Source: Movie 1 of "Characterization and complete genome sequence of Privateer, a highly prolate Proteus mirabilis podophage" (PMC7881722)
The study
The authors isolated a phage, named Privateer, from wastewater treatment plant activated sludge. They characterise its particles, its growth on its bacterial host and its genome.

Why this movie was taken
It is part of the basic description of the infection, following one host cell to complement measurements on bulk liquid cultures. An individual P. mirabilis cell (strain ATCC 35659, the isolation host) from a culture infected at a multiplicity of infection of 3 (about three phages added per cell) was placed on a glass slide under a coverslip. It was filmed between 60 and 80 min after infection with a 100X oil-immersion objective on an inverted microscope. It is a single greyscale panel of transmitted light, apparently phase contrast (the paper does not name the mode). No fluorescent marker or stain is mentioned. The number at lower left runs from 0 to 43 and appears to be seconds; there are 172 frames, about 0.25 s apart. Scale bar 5 µm.

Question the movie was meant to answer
What does a single infected cell look like at this stage of infection, and does its appearance change over time, and how?

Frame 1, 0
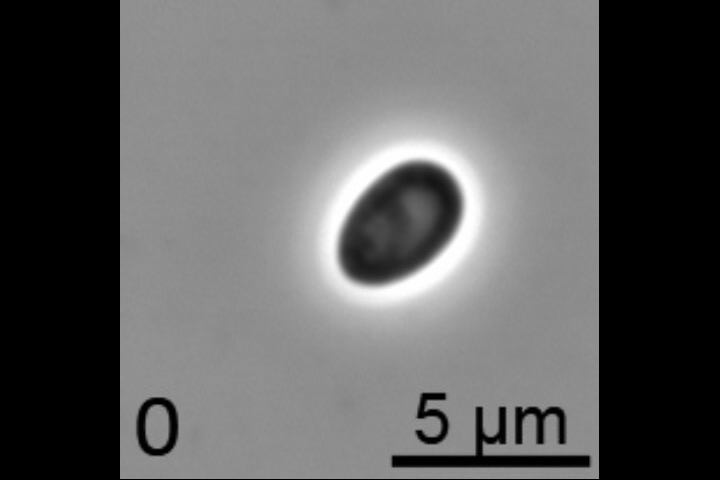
The system is a single *Proteus mirabilis* cell probably in the late stage of infection by phage Privateer. This Gram-negative bacterium is normally a slim rod, held against turgor by a thin peptidoglycan wall between its inner and outer membranes. In lytic infections generally, phage DNA enters, host ribosomes and energy are diverted to copying genomes and building particles, and the envelope is finally breached. Tailed phages of Gram-negative hosts typically do this with a holin that permeabilises the inner membrane, an endolysin that cuts peptidoglycan and spanins that disrupt the outer membrane (PMC10865782). The movie asks what this stage looks like in one cell, which bulk cultures average away.

The cell is still intact: its dense, phase-dark contents and smooth, sharp boundary indicate that cytoplasm is retained. But it is an ovoid about 3.6 µm long and 2.4 µm wide, far broader than the usual rod of roughly 1 µm or less. The wall has therefore probably lost its rod-shaping control, through endolysin action or disturbed wall synthesis, though one frame cannot show when. Inside, two paler regions separated by a darker band lie within a dense periphery. In other bacteria the nucleoid looks paler in phase contrast because it holds less dense material than the cytoplasm (PMC11205073), so these may be DNA-rich zones with fewer ribosomes, or phage replication areas; without a stain, neither DNA nor virions can be identified.

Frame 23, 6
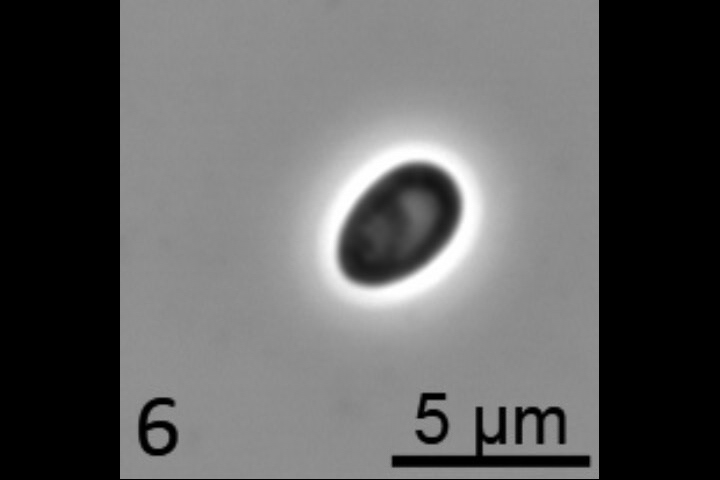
The infected cell holds steady over these 6 s: it keeps its ovoid outline, dense contents and sharp boundary, with no measurable swelling, bleb or loss of contrast. The envelope is therefore still retaining the cytoplasm. Whatever widened the cell is either finished or too slow to show in seconds, as wall remodelling or gradual weakening could be. In other lytic infections, final rupture empties a cell within about a second or less, so that step has not happened here. Steady density cannot exclude small holin lesions that pass ions but keep macromolecules in.

The two paler regions and the band between them also stay in place, so they are probably stable compartments within a crowded cytoplasm rather than freely drifting bodies. The cell neither swims nor jitters, although *Proteus* is typically flagellated and a free cell this size should diffuse visibly. It is probably stuck to the glass or lightly held by the coverslip, so its immobility says little about flagellar activity or viability.

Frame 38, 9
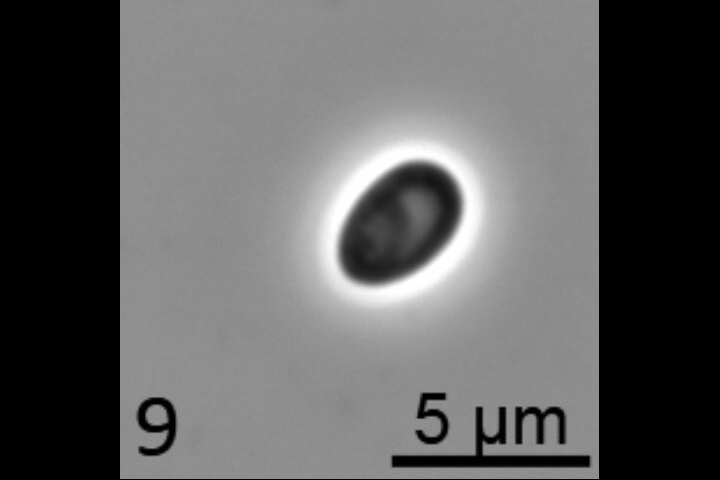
The infected cell stays intact for another 3 s. Its ovoid outline, dense contents and sharp boundary are unchanged, and the paler regions keep their places, with only faint variation in their texture that is no larger than frame-to-frame flicker. The envelope is therefore still holding in the cytoplasm.

The held shape is itself informative. A cell whose peptidoglycan has been fully degraded usually rounds into a sphere under turgor, so the persistent elongation suggests that some load-bearing wall remains, although contact with the glass could also help hold the shape. Two states fit: endolysin may not yet have reached the wall in quantity, with the widening caused earlier by disturbed wall synthesis, or it may be thinning the wall slowly while the outer membrane helps contain the cell. In well-studied phages, holins accumulate with little outward sign before they trigger abruptly, so this calm does not show how close lysis is.

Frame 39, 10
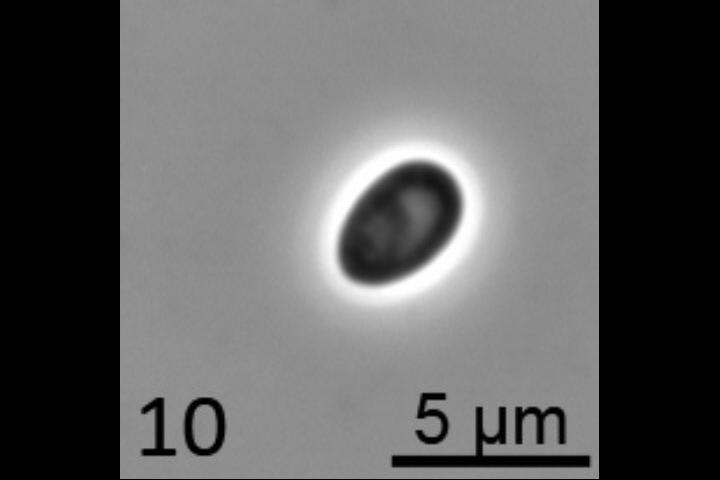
The infected cell does not visibly change over this second: the envelope still holds in the cytoplasm, with the same ovoid outline and dense contents, and the paler regions and the band between them stay in place. Ten seconds of calm now argue against a cell already partway through rapid rupture, but they are a tiny fraction of an infection at least an hour old, so slow wall weakening or continuing particle assembly could go on unseen.

The medium next to the cell also stays clear, with no plume or shed fragments, which agrees with an envelope that has not opened widely. This is weaker evidence than the cell's retained density, because single virions and leaked small molecules would probably be too small or too dilute to show without a stain.

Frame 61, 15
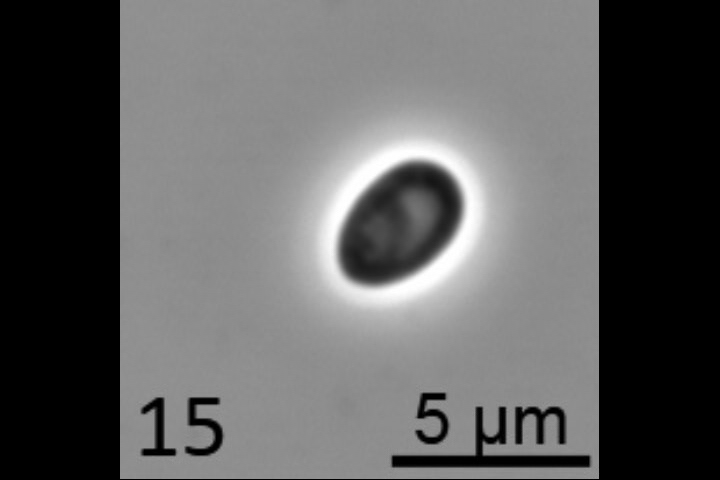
The infected cell stays intact for another 5 s, but it has probably begun to swell very slowly. Its width creeps up steadily by about 0.05 µm, to 2.40 µm, and its length by about 0.03 µm; if its cross-section is round, that is roughly 5% more volume. Each step is tiny, but the drift goes one way and is many times larger than the frame-to-frame flicker. A slight focus drift could supply part of it, so this is a first hint rather than proof.

Water crosses bacterial membranes quickly, so a sudden change in solute content would be expected to change the cell's size within a second or so. A gradual creep fits better with a wall that yields bit by bit under turgor, as it would if endolysin were thinning it or if cross-links were no longer being replaced. The interior also becomes very slightly paler, as mild dilution would make it.

The dense periphery, the two paler regions and the band between them persist, and nothing appears outside the cell, so the envelope still holds the macromolecules in.

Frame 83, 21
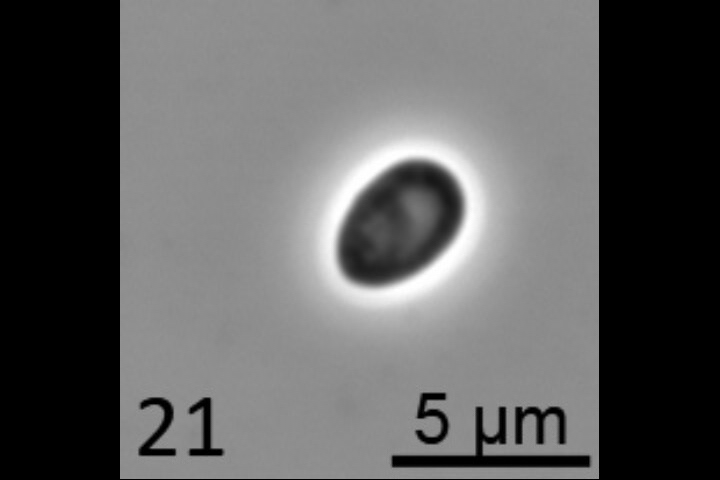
The infected cell keeps swelling slowly behind a closed envelope, so the quiet is only apparent. Over these 6 s it widens by a further 0.06 µm or so, to about 2.46 µm, while lengthening by about 0.03 µm. Since clock 10 it has gained roughly 0.11 µm in width and half that in length, perhaps 10–12% in volume if its cross-section is round. A focus drift should shift both axes about equally, so the uneven growth points to a real, small change of shape: the flanks move out more than the ends. That is what a gradually weakening wall under turgor would do, although pressure from the coverslip could also spread the cell sideways.

The whole cell is now a little paler, including the dense periphery, and the border between the larger paler region and the dark band is slightly softer. Dilution of the cytoplasm by entering water would do this; a small focus shift could add to it. Leakage of bulk cytoplasm is less likely, because the cell is enlarging and no plume appears. No bleb has formed yet.

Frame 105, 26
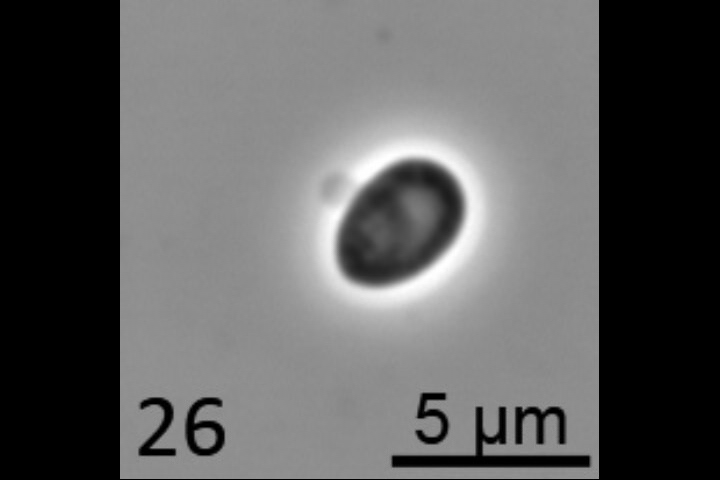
The infected cell's envelope gives way at one spot, and a bleb bulges from the long flank, a little off mid-cell. It first shows as a tiny bump at about clock 22, is clearly rounded within a second, then enlarges more slowly to roughly 0.8 µm by clock 26. The likeliest cause is a local gap in the peptidoglycan, probably cut by endolysin, through which turgor pushes unsupported membrane. In lambda-infected *E. coli*, micrometre-scale holin holes let endolysin out at particular spots, and bursting tends to occur there (PMC10865782), so a similar focus of attack is plausible here. Mechanical stress under the coverslip could contribute.

The bleb is far paler than the cell, so it holds dilute material: either periplasmic fluid under lifted outer membrane, or watery cytoplasm behind a bulging inner membrane. The bleb has not relieved the pressure on the wall, because the body goes on widening, from about 2.46 to 2.55 µm, with no further lengthening, and it pales a little more. The paler regions stay in place and no plume appears, so bulk cytoplasm is not escaping. The bleb's volume is only about 2% of the cell's. This is damage confined to one site on top of a general weakening, not yet lysis.

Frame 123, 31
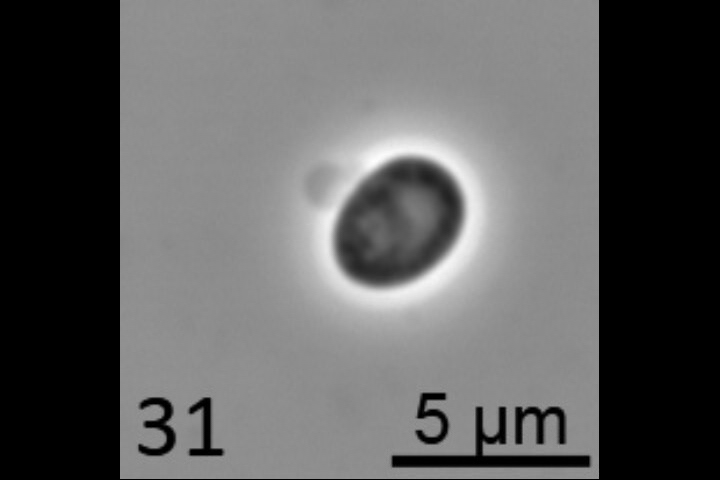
The infected cell's envelope yields both at the bleb and as a whole: the bleb grows steadily from about 0.8 to 1.2 µm across while the body rounds up. The body widens throughout the interval and slightly faster toward its end, from about 2.55 to 2.75 µm, and it shortens by about 0.07 µm. An ovoid that gets wider and shorter under pressure is losing the wall tension that held it elongated, so weakening has spread well beyond the original gap, probably through continuing endolysin digestion. In lambda infections lacking spanins, cells similarly turn spherical once their peptidoglycan is degraded (PMC10865782).

The bleb's volume has roughly tripled, to perhaps 7% of the cell's. Bleb and body enlarge together, so the bleb is not simply draining the cell; net water entry is likely, although flattening under the coverslip could exaggerate the widening. The body and its halo also lose contrast steadily, as dilution or early loss of solutes would cause, though a focus change could contribute.

The paler regions persist and the bleb remains dilute, so most of the dense cytoplasm is still inside. The cell is failing but has not burst.

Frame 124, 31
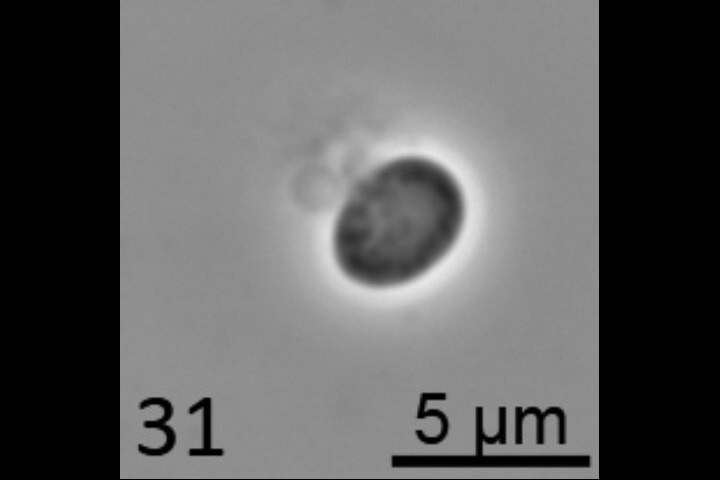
The infected cell has now burst: within a second, its envelope opens on the flank beside the bleb and cytoplasm escapes into the medium. A faint, granular plume spreads from that site. The dark boundary there becomes pale and ragged, while the rest of the outline stays smooth. The earlier gap has therefore probably torn open through both membranes, so turgor drives the contents out locally instead of the whole wall dissolving at once.

The interior responds immediately. The dark band breaks up, the two paler regions merge into one, and the body loses density, as expected if ribosomes and proteins flow toward the opening. Virions are probably leaving too, but are not resolved. Much dense material remains along the far periphery, and the ovoid shape persists, so residual wall probably still supports it.

The original bleb is displaced slightly outward and now looks like a thin-rimmed, nearly empty vesicle, beside a smaller new one; both are probably membrane pushed out or resealed at the tear.

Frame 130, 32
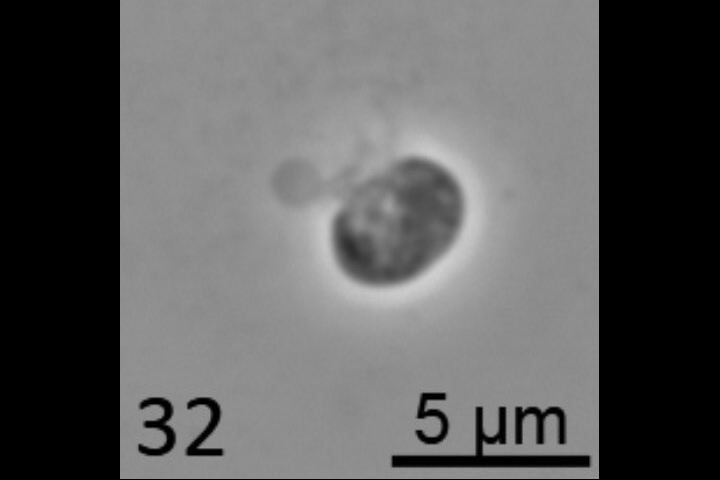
The burst cell now drains through its torn flank rather than emptying at once. Over about 1.5 s the body and its halo lose contrast, and the stretch of envelope at the breach fades further. The outline elsewhere hardly shrinks, so the remaining wall probably holds the shape while medium replaces lost cytoplasm. With turgor probably spent in the first burst, the slower loss is likely diffusion through a limited opening.

The interior is reorganising unevenly. The dense periphery thins and becomes patchy, and the cytoplasm nearest the tear becomes palest, while a dark patch of the former periphery survives at the adjacent end, where material probably drains more slowly. The place that held the larger paler region does the opposite: it grows darker while its surroundings fade. Something there is being left behind or is condensing as ribosomes and soluble proteins leave. Tangled DNA is one candidate, since pale zones in bacteria are often nucleoid, and virion clusters or membrane-bound material are others; neither can be identified unstained.

Outside, the plume thins and spreads within a second, as expected for small, soluble contents. The vesicle drifts about 0.5 µm outward, still about 1.2 µm wide, and a faint strand, perhaps membrane or DNA, trails to the breach. It now looks evenly grey, so it may hold some cytoplasm rather than being nearly empty, though leaving the cell's halo would also darken it.

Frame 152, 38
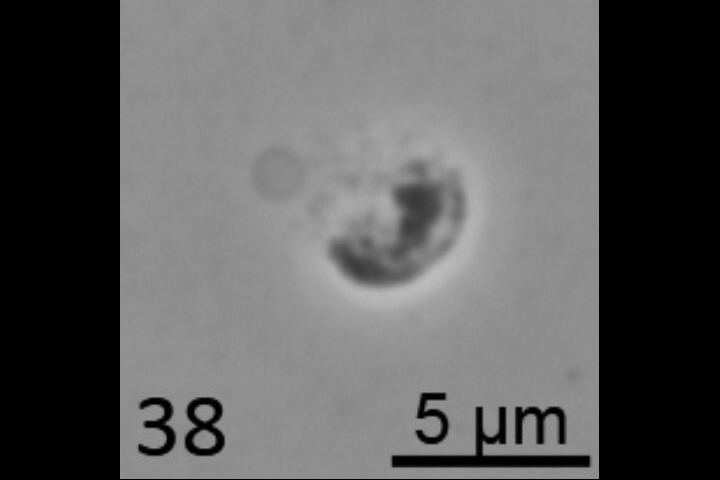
The burst cell loses almost its whole breached flank, leaving an open crescent of envelope and residue. Most of this happens by about clock 35, after which the remnant pales only slowly. My earlier picture of drainage through a limited opening now holds only for the first moments: the gap has spread to about 3 µm, probably as endolysin-weakened wall and membranes tore or peeled back. The far outline barely moves, so residual wall, or attachment to the glass, probably still supports it.

Inside, soluble cytoplasm clears, while a compact mass stands out toward the end away from the dark patch, partly separated from the far envelope by a pale gap. It lies almost entirely where the larger paler region was before the burst, and it darkens as everything around it fades. This fits a nucleoid-like body, host or phage DNA with bound protein, that was less dense than the cytoplasm around it but stays behind and condenses once that cytoplasm is gone. Aggregated protein, clustered virions or collapsed membrane remain possible. Small granules linger at the breach, probably membrane fragments or cytoplasmic debris; single virions would be too small to identify here.

The connecting strand is lost from view, and the vesicle drifts another 0.5 µm, becoming paler and widening from about 1.2 to 1.4 µm, which suggests dilution by water entry.

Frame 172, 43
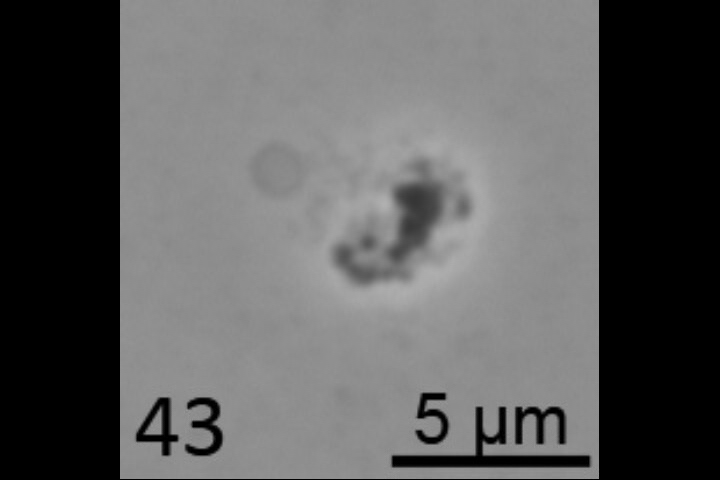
The last smooth part of the burst cell's envelope now breaks up, so the wall I described as supporting the far outline no longer holds as a continuous shell. It fails in abrupt local steps: just before clock 39 a gap opens in the crescent within about a quarter of a second, and by about 41 the arc beside the compact mass has collapsed, equally suddenly, to a granule and a faint wisp. The other segment erodes more gradually into a ragged, beaded remnant by 42–43. Since turgor was probably spent at the burst, the likeliest causes are continued endolysin digestion, which would thin the shell until a strip snaps, and membrane curling into small vesicles. Each local loss may also have released cytoplasm still trapped against the envelope.

The compact mass barely moves and does not pale; if anything it becomes slightly darker and broader, so it is not freely soluble. It may be tangled DNA, aggregated protein or membrane, perhaps stuck to the glass. The detached vesicle persists at about 1.4 µm, probably resealed membrane. Thus a swollen but intact-looking cell became debris about 12 s after bursting, although virion release itself remains unresolved.

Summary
This movie shows one *P. mirabilis* cell from a Privateer-infected culture swelling slowly, then losing its envelope from a single site. In tailed-phage infections generally, holin opens the inner membrane, endolysin cuts peptidoglycan and spanins disrupt the outer membrane (PMC10865782); that sequence is inferred here.

For about 10 s the cell, an ovoid of roughly 3.6 by 2.4 µm, does not change. From about clock 10 it widens steadily, gaining about 0.11 µm by 21 with less lengthening, while its dense contents stay inside. At about 22 a bleb emerges from the long flank, probably membrane pushed through a local wall gap. It reaches about 0.8 µm by 26 and 1.2 µm by 31, as the body widens faster, to 2.75 µm, and shortens slightly, which suggests water entry and a weakening wall.

At about 31 the flank tears beside the bleb and cytoplasm escapes as a plume. The cell pales over seconds, most of the breached flank is gone by about 35, and the remaining envelope fails in abrupt steps from 39 to 43. A compact mass, where the larger paler region had been, and a detached vesicle remain.

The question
At this stage the infected cell is a broad, phase-dark ovoid with a smooth boundary and two paler internal regions (clock 0 and 10). Its appearance does change: about 10 s of stability, 12 s of slow swelling, a growing bleb (22–31), abrupt rupture with a plume (31), then fragmentation to residue and a vesicle (43).

The movie answers this clearly for this cell. The paper's two companion movies suggest what is general. Both cells are also broad (about 7.2 by 2.2 and 4.8 by 2.8 µm), with paler interior regions, and both burst within one frame interval at one site, lose the envelope piecemeal and leave dark masses. The bleb varies: one of them shows a small bleb 3–4 s before bursting at that spot, the other shows none. No uninfected cell is shown. The broad shape precedes the recordings, the exact time after infection is unknown, and neither virions nor lysis proteins are visible, so phage-driven lysis is well supported but inferred.

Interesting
1. The cell is wide before it fails, and widens further before anything bulges. Slow swelling from about clock 10 suggests that the wall was already yielding, through endolysin action or disturbed wall synthesis. The initial shape is clear and the rounding after 26 is clear; the first hundredths of a micrometre could include some focus drift. Filming from infection beside uninfected cells, with a fluorescent D-amino acid to report wall synthesis, would help separate the causes.

2. Failure starts at one flank site, about 9 s before rupture. The bleb may mark a local wall gap near a holin lesion or a weak spot. In lambda-infected *E. coli*, a dye reporting inner-membrane opening rises on average 13 s before the burst, and the burst tends to occur at the holin site, mostly at a pole (PMC10865782); the timing here is similar, the place differs. The sequence is clear; the mechanism is moderately likely, and coverslip stress is an alternative. Tests include mapping bleb sites in many cells without compression, labelling both membranes, and changing medium osmolarity.

3. A compact mass outlasts the cytoplasm and lies where the larger paler region was. Nucleoids look pale in intact bacteria because they are less dense than cytoplasm (PMC11205073), so the mass may be host or phage DNA that stays and condenses as soluble material clears (clock 32–43); aggregated protein, membrane or clustered virions are alternatives. Its position and persistence are clear; its identity is unknown. DNA and membrane dyes, DNase treatment, labelled capsids and electron microscopy could identify it.

